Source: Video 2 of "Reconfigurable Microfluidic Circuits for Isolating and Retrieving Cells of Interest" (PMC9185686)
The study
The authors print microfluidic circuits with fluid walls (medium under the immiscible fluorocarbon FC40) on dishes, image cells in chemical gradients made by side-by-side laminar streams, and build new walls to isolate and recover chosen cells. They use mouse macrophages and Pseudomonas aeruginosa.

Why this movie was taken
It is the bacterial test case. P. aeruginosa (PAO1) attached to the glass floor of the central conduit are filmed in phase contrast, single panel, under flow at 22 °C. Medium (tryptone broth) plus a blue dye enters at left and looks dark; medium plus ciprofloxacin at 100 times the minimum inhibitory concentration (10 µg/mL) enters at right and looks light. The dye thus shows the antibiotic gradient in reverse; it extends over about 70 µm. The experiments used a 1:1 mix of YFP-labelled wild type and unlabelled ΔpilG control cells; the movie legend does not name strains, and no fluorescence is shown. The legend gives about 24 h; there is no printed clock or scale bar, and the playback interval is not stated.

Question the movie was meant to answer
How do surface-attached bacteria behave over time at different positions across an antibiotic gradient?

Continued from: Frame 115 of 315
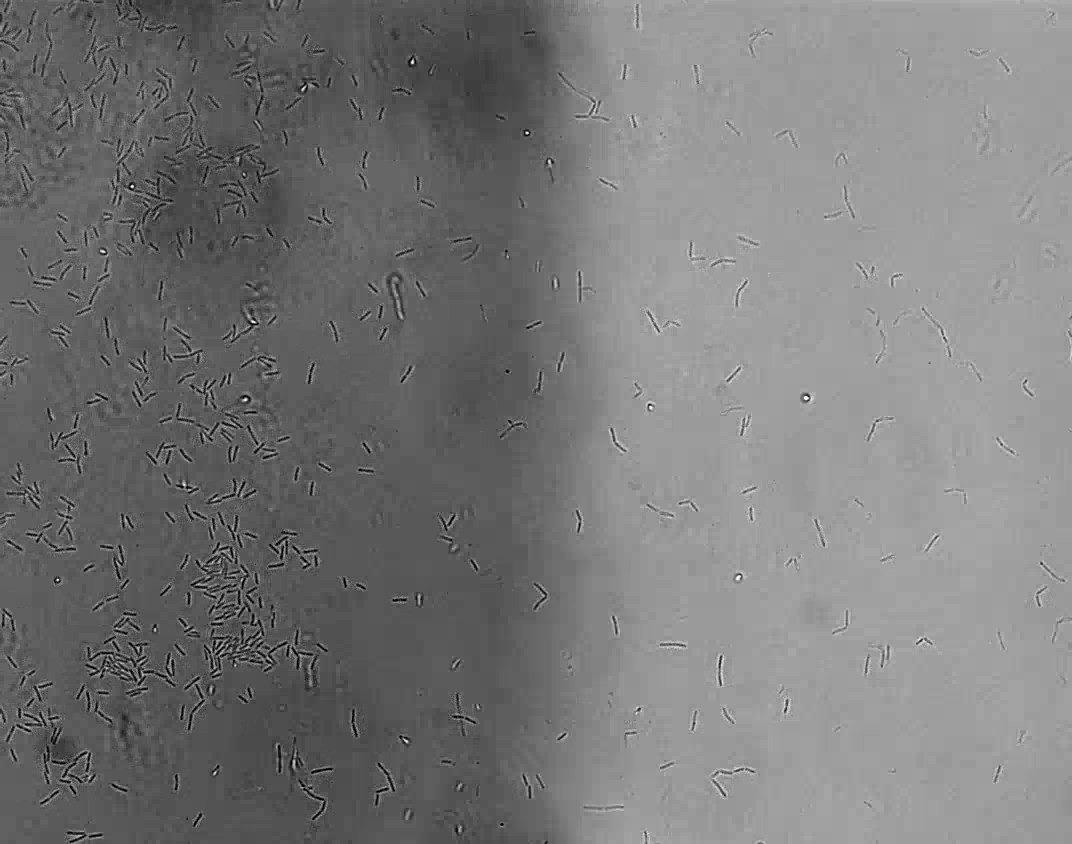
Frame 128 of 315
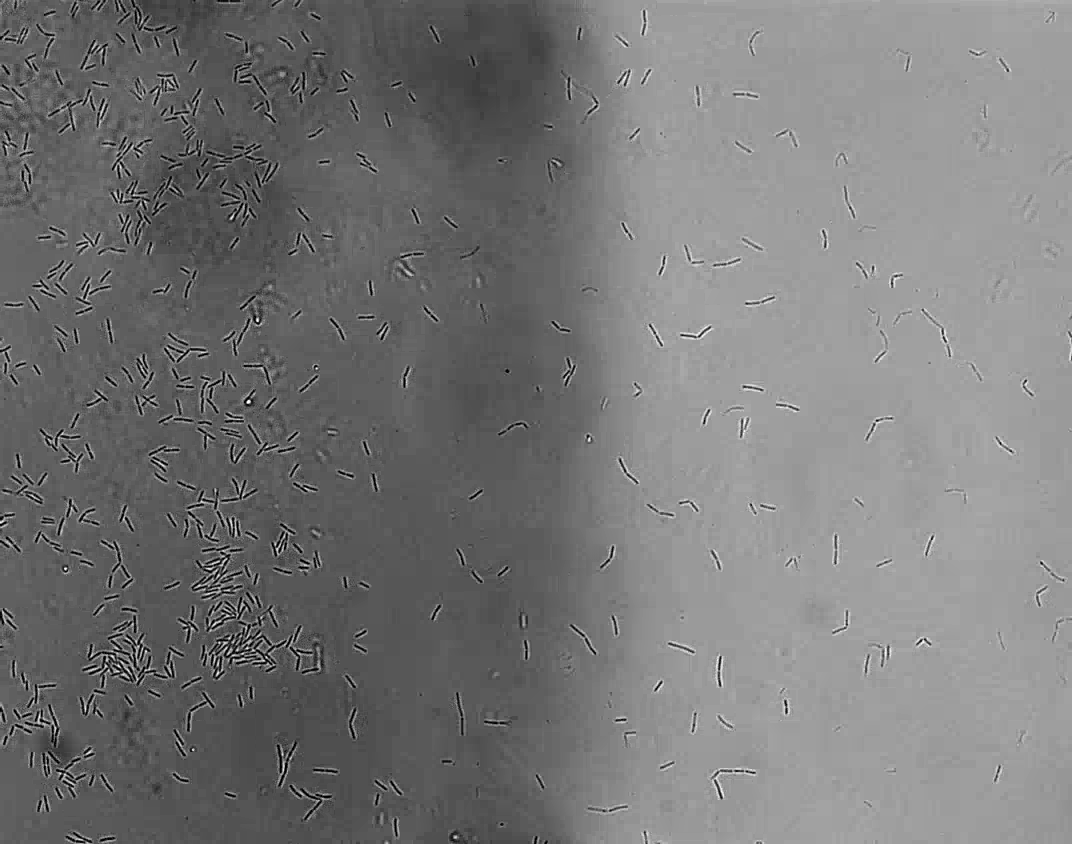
Several attached pairs near the boundary creep toward the antibiotic, probably by twitching. The V-shaped pair at the interface shifts step by step toward the drug stream, then unfolds into a nearly straight doublet about two body lengths away. Two pairs just inside the drug stream also move a little deeper, with part of their shift along the interface. In the dyed zone, a folded pair leaves the side of a long rod and opens out toward the drug, while that rod and a nearby bent chain stay fixed. Among followed boundary rods that shift more than about half a body length, 20 go drugward and 3 go back.

My suggestion that flow could drive this movement passively now looks too broad, because laminar flow along the interface does not easily explain gradual cross-stream travel, nor its one-sidedness. In other work, P. aeruginosa biases twitching up antibiotic gradients, and cells lacking PilG do so much less (PMC9734745), but strain is unknown here, and the dye gradient runs exactly opposite to the drug.

Most deep drug-side chains remain arrested, but the rod that recently joined one lets go and moves off downstream, so it is still active at high dose. The drug-free clusters only rearrange and fill in slightly.

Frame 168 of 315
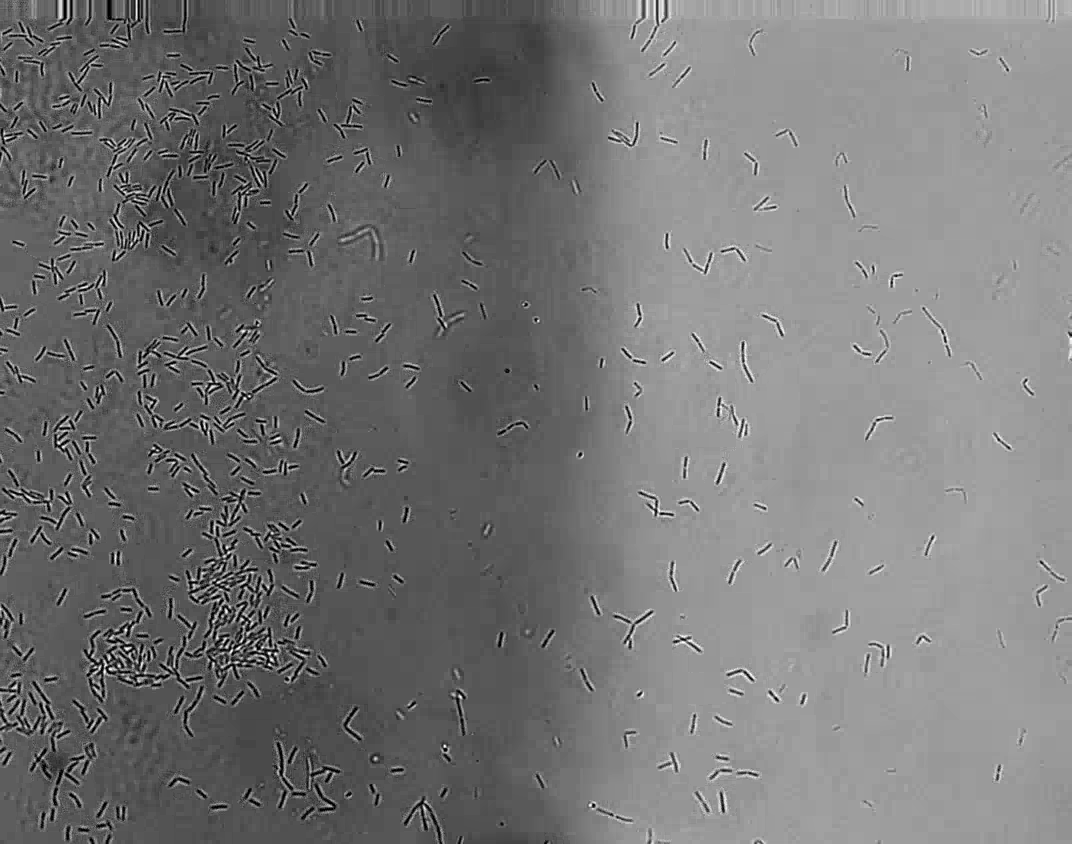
The drug-free colony keeps growing, while the rim of the ciprofloxacin stream gathers cells that crawl in from the boundary. Far from drug, the clusters thicken and join upward and outward, so net growth is now hard to deny, although sharper late focus exaggerates it. The dyed zone between stays sparse: rods there are replaced while a bent chain and a long doublet lying along the flow stay fixed.

Just inside the drug stream, dark rods and doublets rise from about 40 to nearly 60 and become denser than at the interface itself. A doublet at the interface steps a body length or two drugward, then is joined by others to form a branched group. Of the boundary rods that shift more than about half a body length, 63 go drugward and 7 back, and few rim cells appear far from any neighbour, so crawling supplies most of the rim and attachment from the flow little. Accumulation beyond a sparser strip needs biased movement, slowing in the drug, or both, as reported for "suicidal" chemotaxis (PMC9734745).

Most deeper pairs and chains hold position and length. One rod there, however, travels about five body lengths downstream and slightly deeper, stands on end midway and joins another deep chain, so not every cell at high dose is arrested. Doublets are common at the rim, perhaps because separation is delayed.

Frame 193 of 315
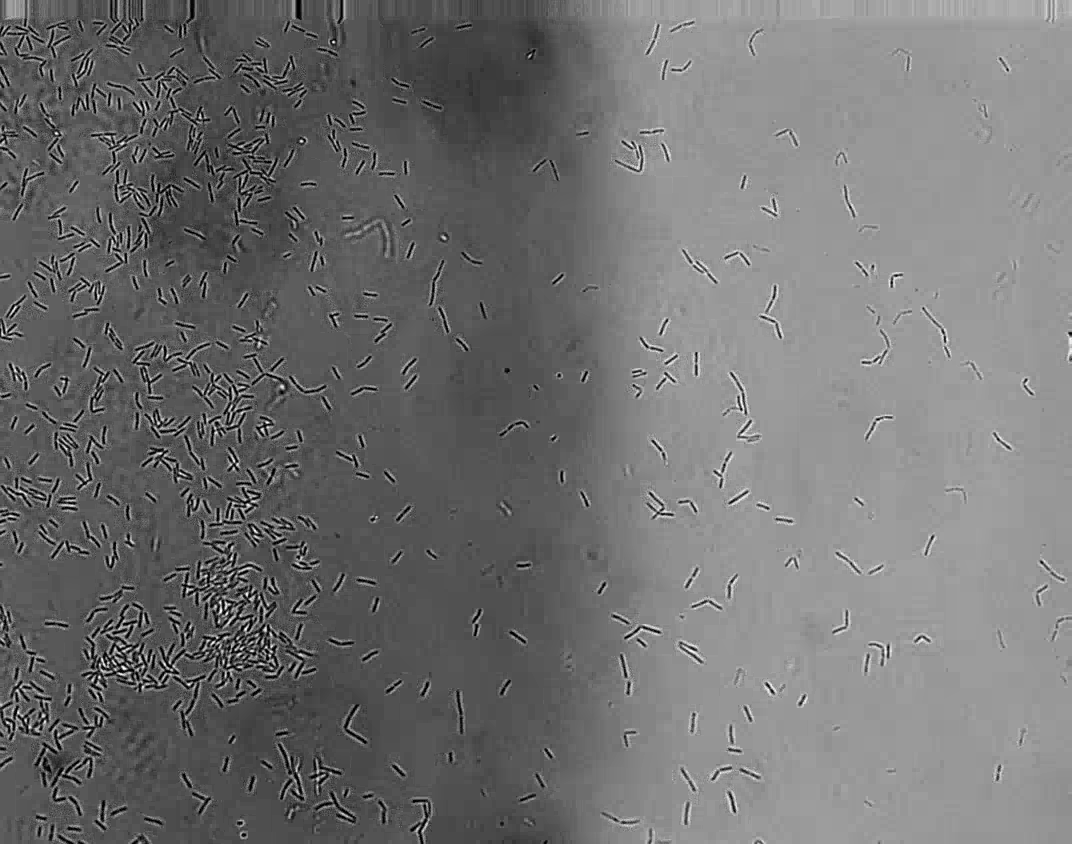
The rim of the ciprofloxacin stream is still a meeting place for active cells, which keep arriving from the dyed side and regroup there without advancing much deeper. Just inside the drug, a long doublet and shorter neighbours draw into an arc and mostly stay together. Closer to the interface, several rods collect beside a small pair, while the branched group formed earlier partly breaks up. Boundary rods that shift still go mainly drugward, 35 against 8, and none of the rods newly followed in the rim appears far from an existing cell, so pilus-driven crawling rather than attachment from the flow feeds this gathering. Since groups also disperse, capture at the rim is not yet permanent.

In the dyed zone, a branched group with one arm lifted out of focus opens into a chain along the flow and then holds, consistent with loosely held partners swinging down and re-attaching. The nearby bent chain stays fixed while single rods come and go.

The drug-free colony spreads modestly toward the boundary. Deep in the drug, most pairs neither grow nor move; one cell is lost, probably detached or lysed, one long doublet merely swings, and the doublet that joined a deep chain rocks at its tip.

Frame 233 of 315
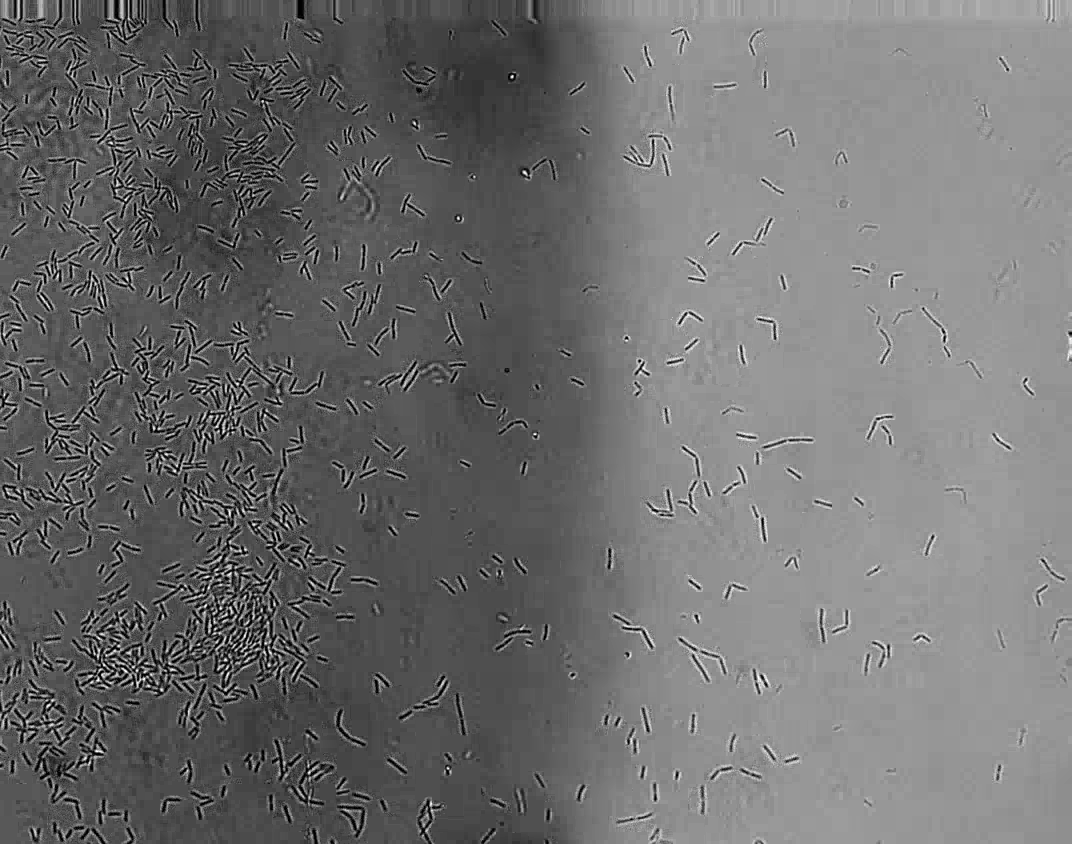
The drug-free population is extending its edge toward the antibiotic while staying well short of the interface. Rods and small groups fill gaps at the colony's flank and persist through several views, so growth plus local twitching is likely. My suggestion that low ciprofloxacin prevents growth in the dyed zone now fits only the strip nearest the interface, where the bent chain and V-shaped pair stay fixed and other rods turn over.

At that flank, a long doublet kinks, folds and shifts, and a defocused chain repeatedly changes its bend, as expected if it is partly lifted off the glass.

Inside the drug rim, which now holds about 90 rods and groups, clusters form and disperse, and a long multi-cell chain swings crosswise; its visible segments argue against a single SOS filament. Movement there remains one-sided, 34 shifts drugward against 5 back, but in the dyed zone it is more mixed, 36 against 12. Farther in, the doublet at the tip of a deep chain lets go and slides about three body lengths downstream to a resident V-shaped pair. It is therefore a cell still moving at high dose, not one newly arrived from outside. Most deep pairs remain unchanged, but one long-resident doublet gives way to a small compact body, through lysis, detachment or tilting upright.

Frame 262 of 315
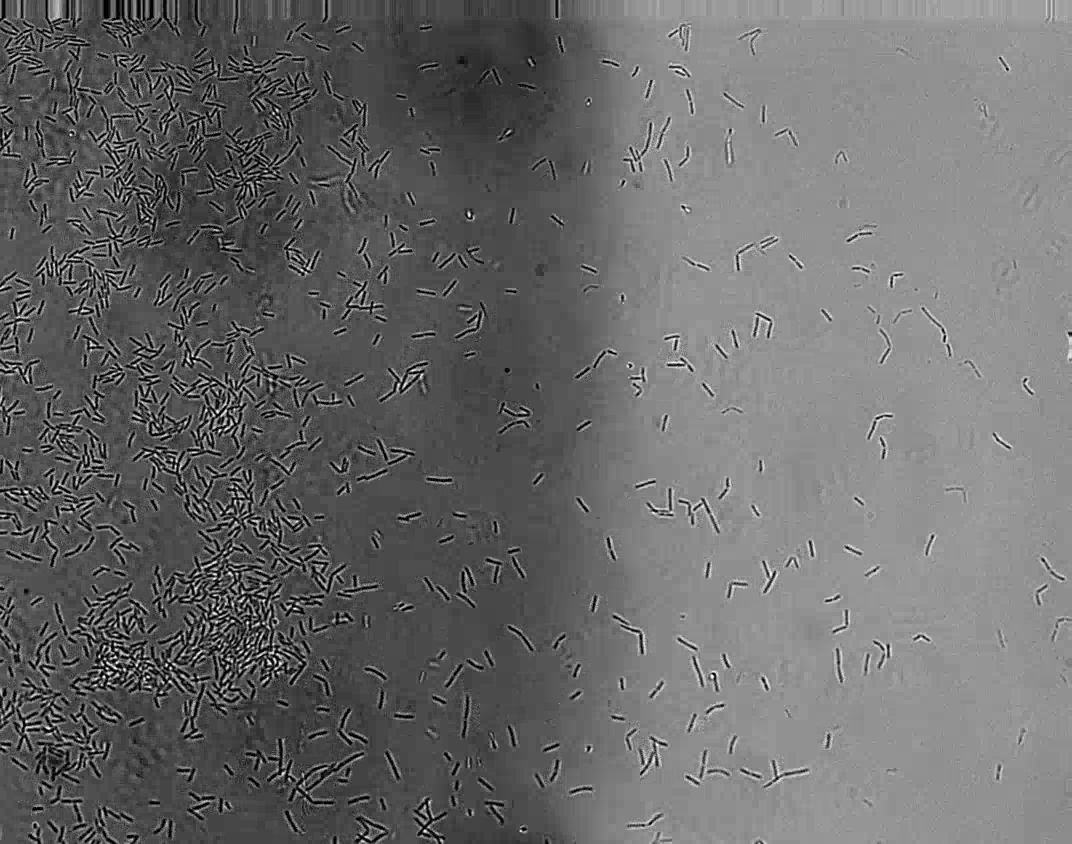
The drug-free colony's leading flank is now seeding small, lasting groups in medium closer to the antibiotic. Beside the fixed bent chain in the dyed zone, passing rods gather, change angle and form a branched cluster that stays. My description of that strip as mere turnover around fixed cells is therefore too simple. A stationary cell may act as an obstacle or sticky anchor for twitching neighbours. Nearer the colony, a fan of rods persists and fills out, while long doublets appear among neighbouring groups, consistent with local growth and division plus recruitment.

At the interface, separate rods give way to a kinked chain, probably by cells meeting. Inside the drug rim, the long multi-cell chain turns end over end and slides some 16 rod lengths along the interface, then lodges against a resident rod as part of a branched group. Flow dragging a loosely held chain explains that path best. By contrast, a long doublet creeps out of the rim about four rod lengths deeper into drug, bending and folding on the way, and settles against a pale resident; that cross-stream path looks like twitching. Rim cells still shift mainly drugward, 27 against 4. Most deep pairs keep their length and place, fitting sustained arrest rather than filamentous growth.

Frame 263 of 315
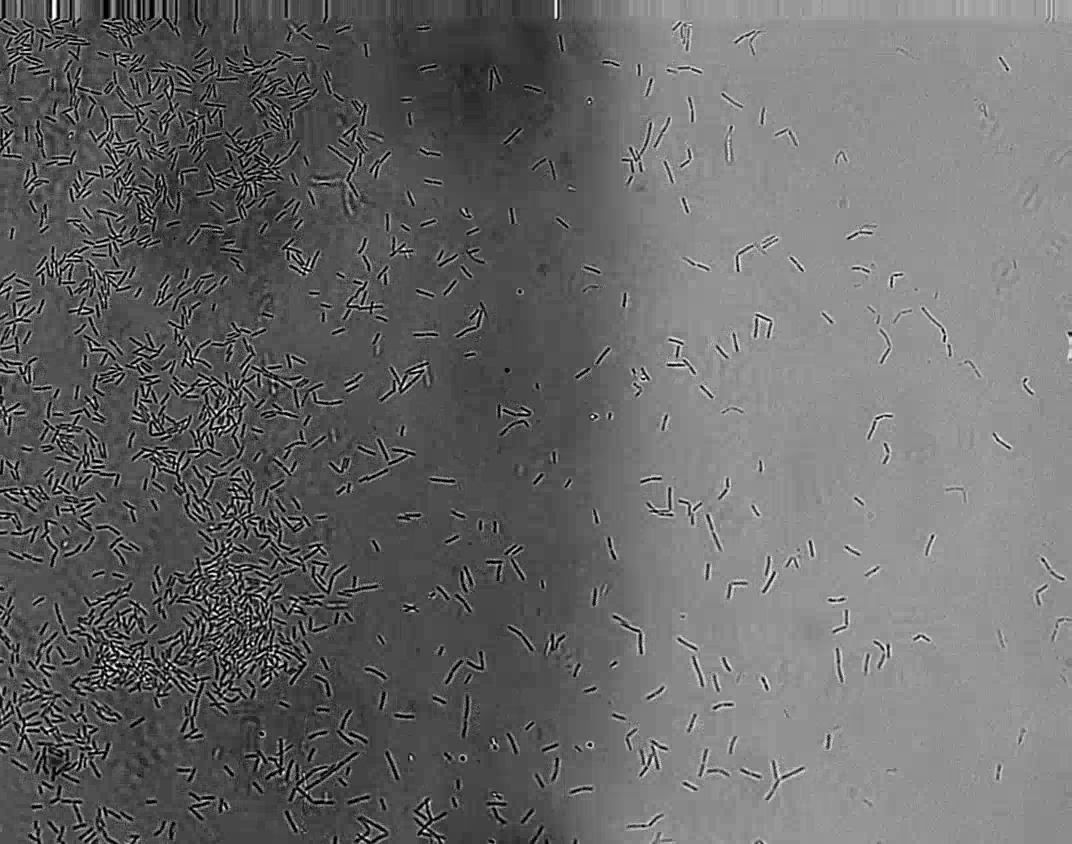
The boundary population is swapping between lying flat and standing on one pole, in both directions at once. Near the interface, two compact bodies give way to flat rods almost on the spot, one in the drug rim. In the dyed zone a flat rod is replaced by a compact bright spot, and another by two small bodies, perhaps two upright daughters. Weak polar attachment, acted on by flow or pili, would do this, although exchange with arriving cells cannot be excluded in a single step.

Contacts between cells are just as loose. The interface chain that I took to form by cells meeting has already lost its end member, so such contact need not hold. In the drug rim, a long doublet parts from a branched group and slips along the interface, while a folded pair opens almost straight.

The cluster around the bent chain persists, with one member turning, supporting its role as an anchor. The drug-free colony and most deep drug-side cells hardly change.

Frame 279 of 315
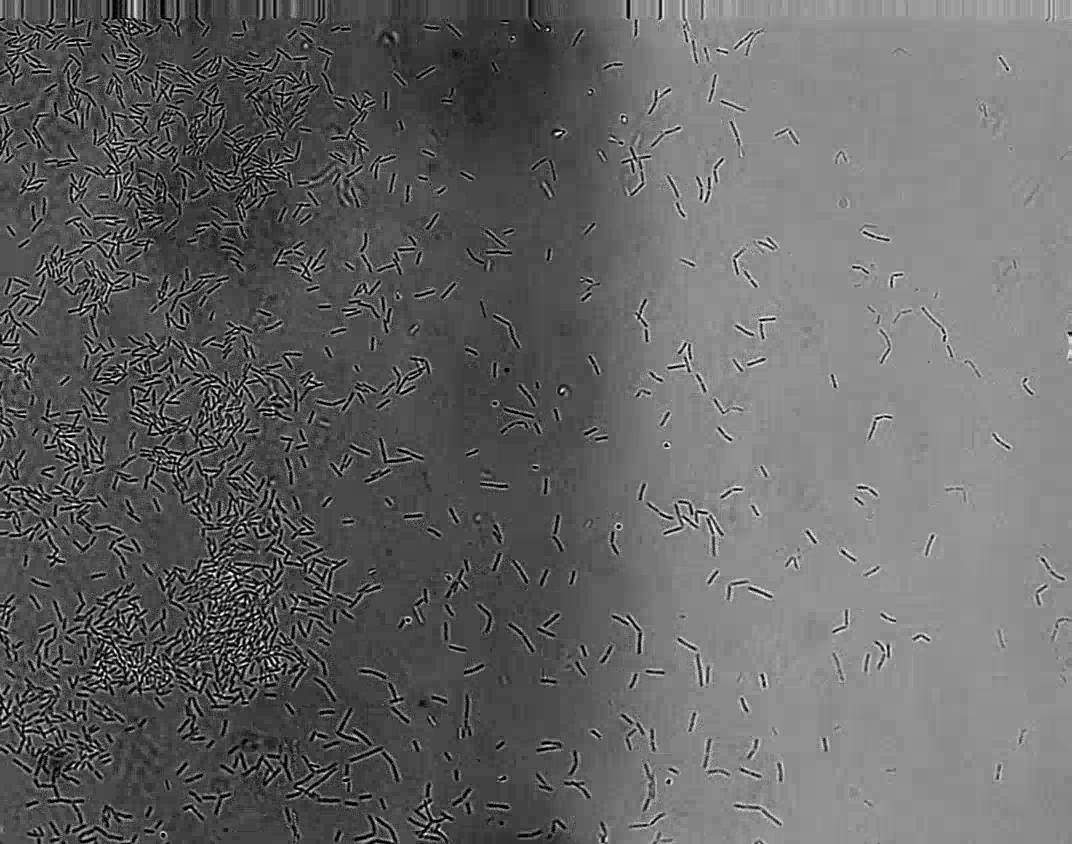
The rim of the ciprofloxacin stream is now holding some groups together, even as membership turns over nearby. One branched group just inside the drug links up with a neighbouring long doublet into a zigzag and persists through several views, while a group nearer the interface gains members and becomes cross-shaped. Incoming cells probably lodge against slowing ones: rim objects rise from about 95 to 130, and rods that shift there go drugward 26 times against 4. Weak cell-to-cell contacts can still fail, as when a three-armed group farther down the rim breaks up.

In the dyed zone the anchor idea is only partly supported. The fixed bent chain keeps its place, but its neighbours realign and exchange, and another folded cluster opens and scatters as separate rods. Nearer the colony, a kinked doublet is joined into a longer end-to-end chain, and the drug-free clusters thicken modestly, consistent with continued growth.

Deeper in drug, the active doublet leaves the V-shaped resident and moves about two rod lengths downstream in small steps until it lies beside a pale resident rod, so some cells still move at high dose. Most others remain fixed and unelongated.

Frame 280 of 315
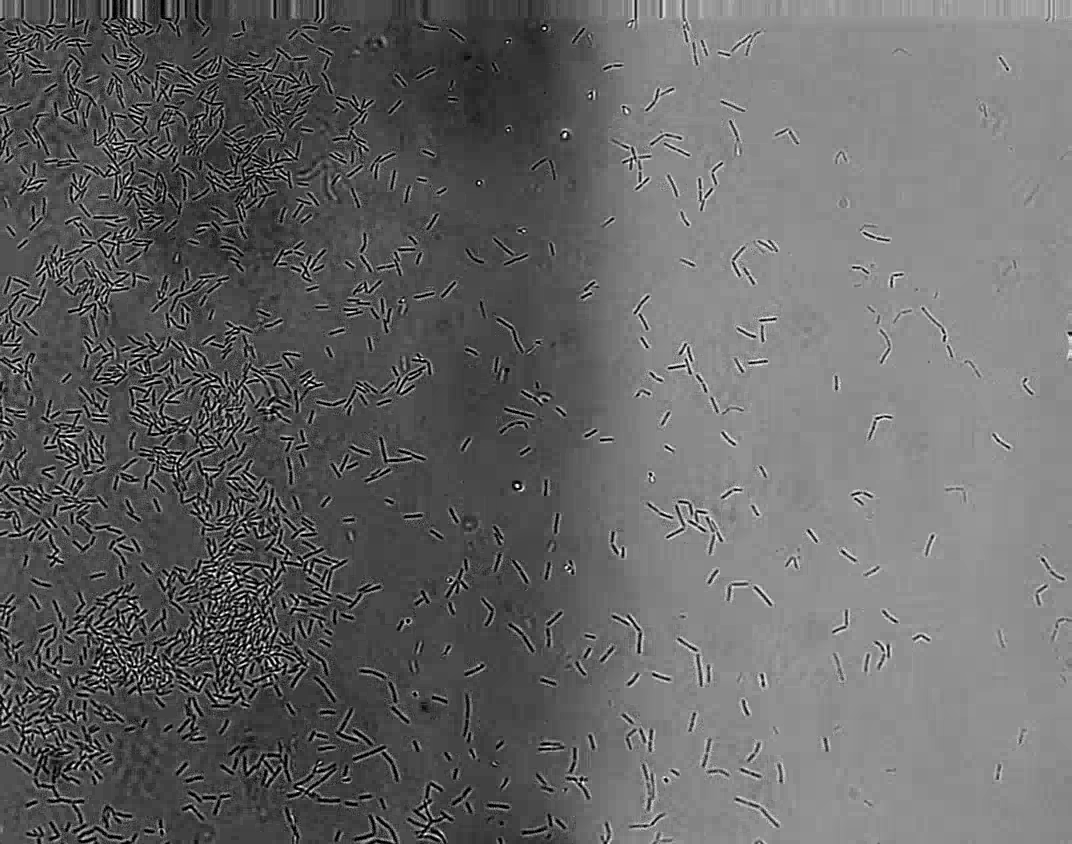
Cells along the boundary are again lifting and lying back down on small polar contacts, while both flanking populations hold still. In the dyed zone, a long flat doublet is replaced by one bright compact body near one of its former ends, as if the pair had pivoted upright as a unit; two short rods likewise give way to small bright spots. In the drug rim, a rod beside the zigzag seems to stand, while a bright body a few cell lengths away gives way to a flat rod. Flow or pilus retraction could drive this, although exchange with passing cells remains possible.

Contacts between cells are just as changeable: a long bent chain in the dyed zone gains a pale rod at one end, the three-member chain at the interface loses its last cell, and the cross-shaped group rearranges its arms. The zigzag's core persists.

The interface retreats about a cell length toward the drug-free side, probably raising ciprofloxacin around these cells. The lifting need not be a drug response, because similar switching occurred earlier. Deep arrested pairs barely change.

